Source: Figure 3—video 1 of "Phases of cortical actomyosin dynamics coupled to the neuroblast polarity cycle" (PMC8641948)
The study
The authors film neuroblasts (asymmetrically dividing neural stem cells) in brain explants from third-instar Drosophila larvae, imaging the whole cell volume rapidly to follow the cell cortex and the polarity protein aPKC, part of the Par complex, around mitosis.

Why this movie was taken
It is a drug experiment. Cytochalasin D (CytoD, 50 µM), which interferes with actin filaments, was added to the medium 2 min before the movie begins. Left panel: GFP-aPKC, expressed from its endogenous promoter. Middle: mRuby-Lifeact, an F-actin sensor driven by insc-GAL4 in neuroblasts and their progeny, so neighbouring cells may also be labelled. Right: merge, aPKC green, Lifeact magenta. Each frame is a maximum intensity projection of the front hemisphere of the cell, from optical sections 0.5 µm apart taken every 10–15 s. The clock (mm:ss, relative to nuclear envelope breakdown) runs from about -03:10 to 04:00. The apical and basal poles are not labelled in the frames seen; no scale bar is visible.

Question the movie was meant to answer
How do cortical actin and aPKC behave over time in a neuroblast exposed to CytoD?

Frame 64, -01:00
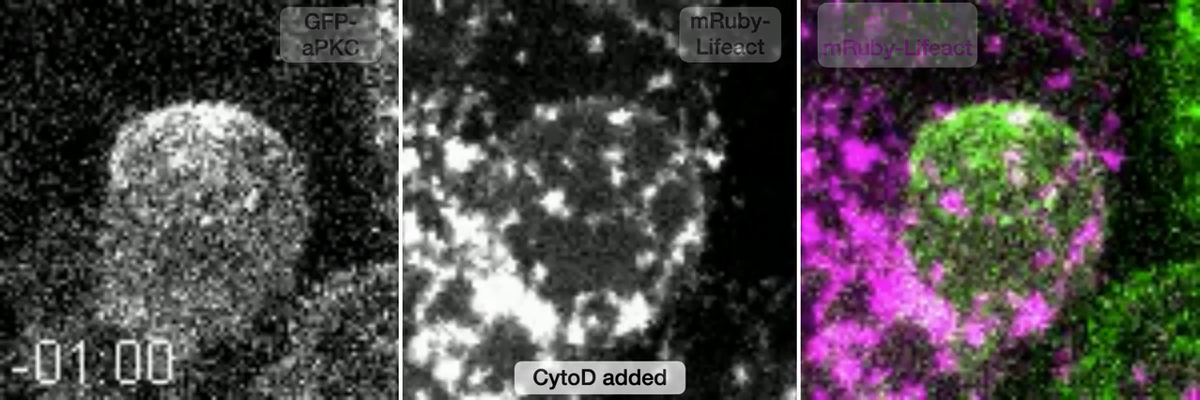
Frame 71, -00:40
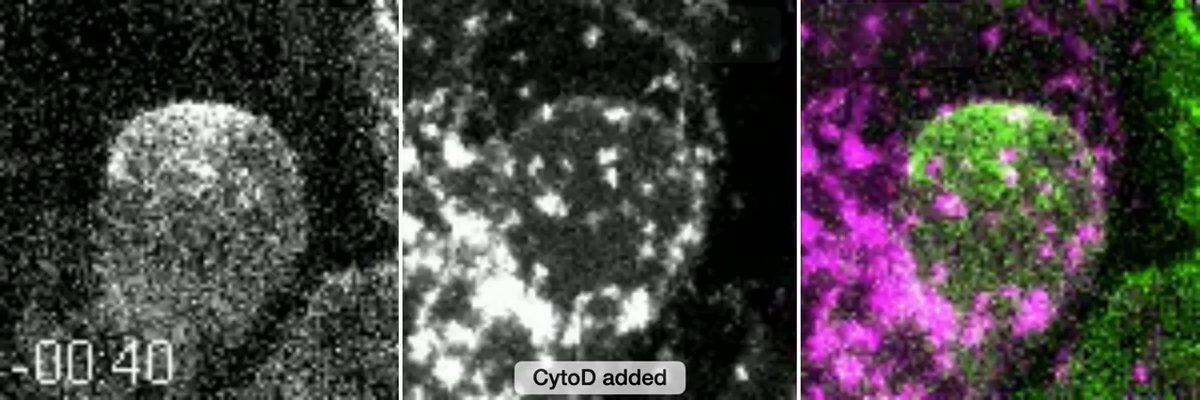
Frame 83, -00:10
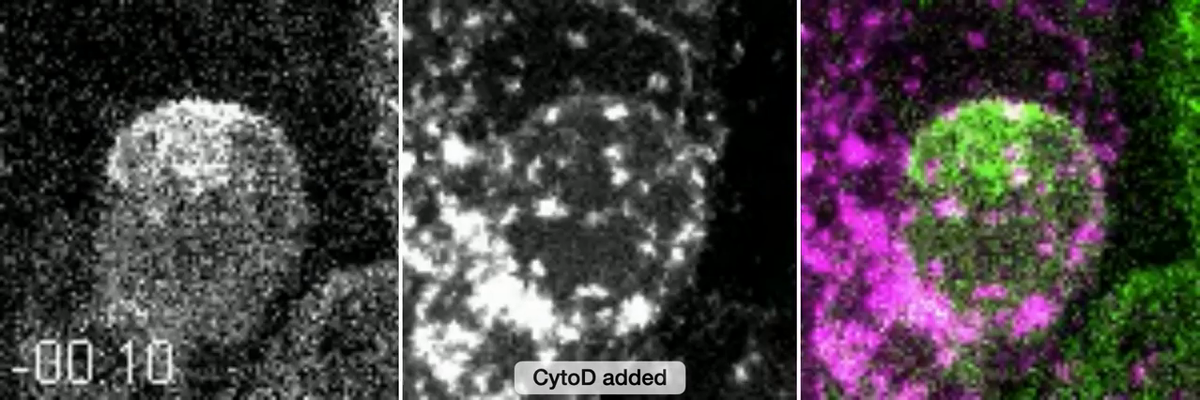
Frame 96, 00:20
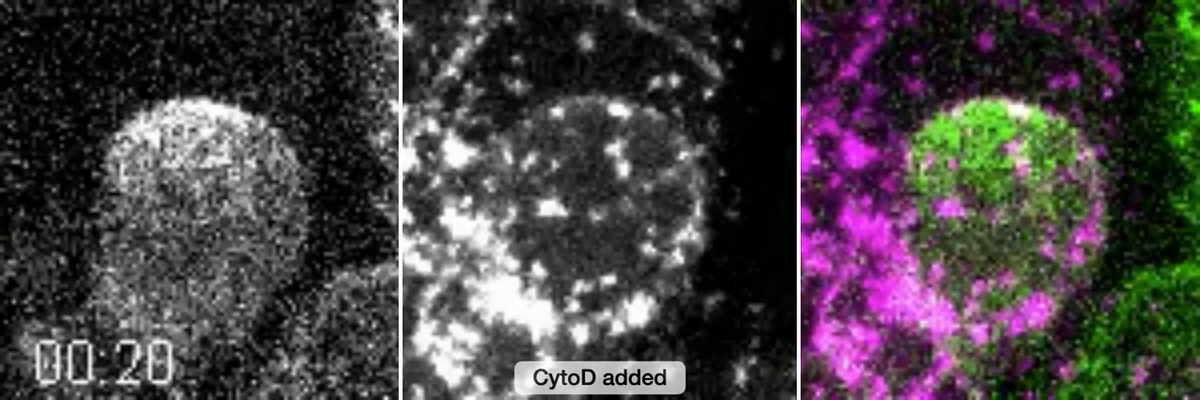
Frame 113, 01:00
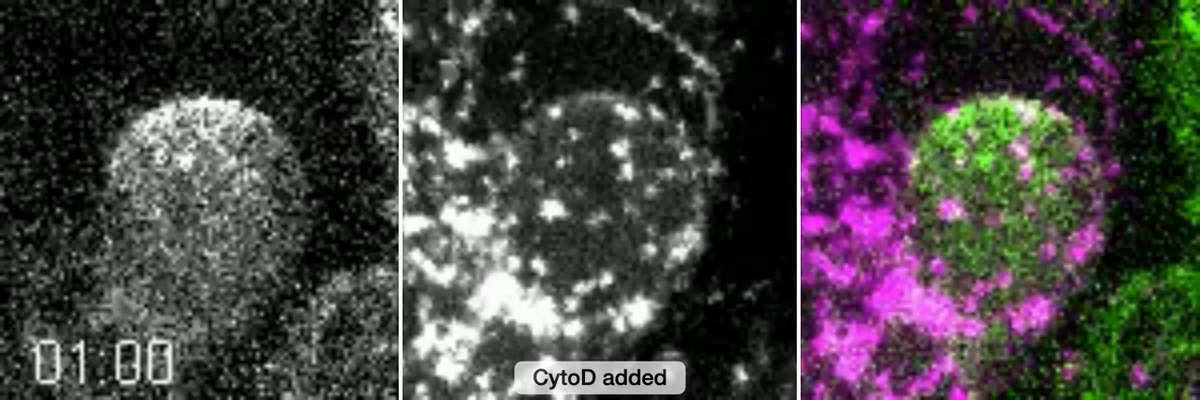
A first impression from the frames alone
Basal Lifeact foci creep steadily toward the cell centre while the clump at the aPKC domain edge stays fixed. Frames show: the basal arch breaks into a row of foci, and the row advances by about a fifth of the cell width from -01:00 to 04:00. The clump below the aPKC domain hardly moves, so whole-cell drift cannot explain it. Known: in untreated cells, progeny contacts near the basal pole are dragged apically by the cortex. Inference: CytoD may split the cortex into a basal part that still moves and an apical part that does not, so flow could be mechanically uncoupled and not abolished. Progeny spreading over the neuroblast is an equal alternative.

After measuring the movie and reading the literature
Basal actin spots keep creeping despite cytochalasin
In one of eleven drug-treated fly neural stem cells examined, two actin spots at the base, next to the daughter cells, slid about 2-3 micrometres toward the cell centre although the cell surface is reported to be nearly static; the cause, and whether the spots belong to the stem cell or its daughters, were not tested.

The tests that would decide the cause (neuroblast-only membrane label, original z-stacks, myosin reporter, progeny ablation) cannot be run on these projections, and repetition came out against generality: 1 of 11 CytoD segments shows the movement, this cell only.

Cytochalasin D is reported to make the mitotic neuroblast cortex 'relatively static' and to stop aPKC gathering into a cap. The first reader noticed that basal actin foci in the example cell still move toward the cell centre. That is correct for two central foci. One rises about 35 px after -01:00 and 60 px over the movie, the other 45 px: roughly 1.8-3.1 µm at 0.5-0.6 µm/min, about a fifth of the cell width (scale). Kymographs agree, and a longer copy of the cell shows a plateau. The clump below the aPKC domain and the progeny at left move only about 2 px, so drift is not the cause.

The surrounding description needs correction. Flank foci of the row move only 7-10 px after u12 and one large basal clump 7 px, so an arch is flattened from the middle. The apical cortex is not immobile: foci there spread outward by up to 28 px with the outline, and it is the equatorial foci that stay. A moving base and a still apex is therefore too simple.

What moves is unknown. Lifeact labels neuroblast and progeny, and the projection has no depth. Progeny contacts wrap untreated neuroblasts and move apically in prophase (PMC8174105), so contact remodelling during rounding is my preferred inference (about 45%). Shape change in projection (30%) and residual cortical flow (15-20%) remain.

Of ten other CytoD segments none clearly repeats it. One is a weak candidate, two have upward tracks not separable from field drift, and in one the basal arch moves the opposite way. The tracker does recover the basal foci in the low-resolution copy of the main cell, but sampling is coarse. The high-resolution CytoD example shows no basal advance, and no such row is visible with LatA. An untreated cell shows faster, cell-wide apical movement.

The paper does not describe the movement. Its Fig. 3A stills contain the foci; its kymograph covers the apical half only. This is a small, real exception to 'static' in one example cell, of a known kind. Mechanical uncoupling was not tested.

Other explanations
1. Shape change or z shift alone (rounding or tilting of the basal taper within a front-hemisphere projection), about 30%, untested. For: apical foci diverge outward with the outline; depth changes become lateral shifts in projection. Against: the outer basal boundary moves much less than the foci (Lifeact profile); adjacent clumps barely move.
2. Residual apically directed flow of the neuroblast's own basal cortex under CytoD (the reader's uncoupled flow), about 15-20%, untested. For: direction and rough timing. Against: flank foci slow, equatorial foci fixed, 0 clear repeats in 10, apical part not still.
3. Whole-cell drift, rigid translation or tracking error, under 5%: fixed clump, 2.2-px field shift, two separate tracks, and kymographs of two encodings of the same cell.

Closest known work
Nearest, opened: PMC8174105 (LaFoya & Prehoda 2021; passages read). In untreated neuroblasts, progeny contacts near the basal pole move apically in prophase, progeny filopodia can encircle the neuroblast, and LatA makes membrane domains 'nearly completely static' (n = 15). Same: place, direction, approximate phase. Left as new: slow movement of two foci under CytoD in one cell.
PMC6138640 (passages read): neuroblast/last-born GMC interface has tubular extensions that disappear at mitotic rounding; same place, no CytoD creep in passages read.
Abstract openings only: PMC6524966 (actin-dependent cortical flows), PMC5783611 (actomyosin retention of Miranda), PMC5680339 (basally directed myosin flow at anaphase), PMC10331462 (apical protrusions).

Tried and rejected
Uniform drift rejected (fixed clump, 2.2-px progeny shift). A second drift field at upper right gave erratic values of about 30 px; it contains a label and little structure, and was discarded. Outline widths at lower levels merge with neighbours or reach the search limits and were not used. A check failed on array shapes, a check gave no picture, a check failed; redone in checks. Tracks in the low-resolution compilation are noisy, point in all directions and are not drift-corrected, so absence there is moderate evidence only. The untreated compilation was viewed, not tracked. No calls remained for further tests at this revision.

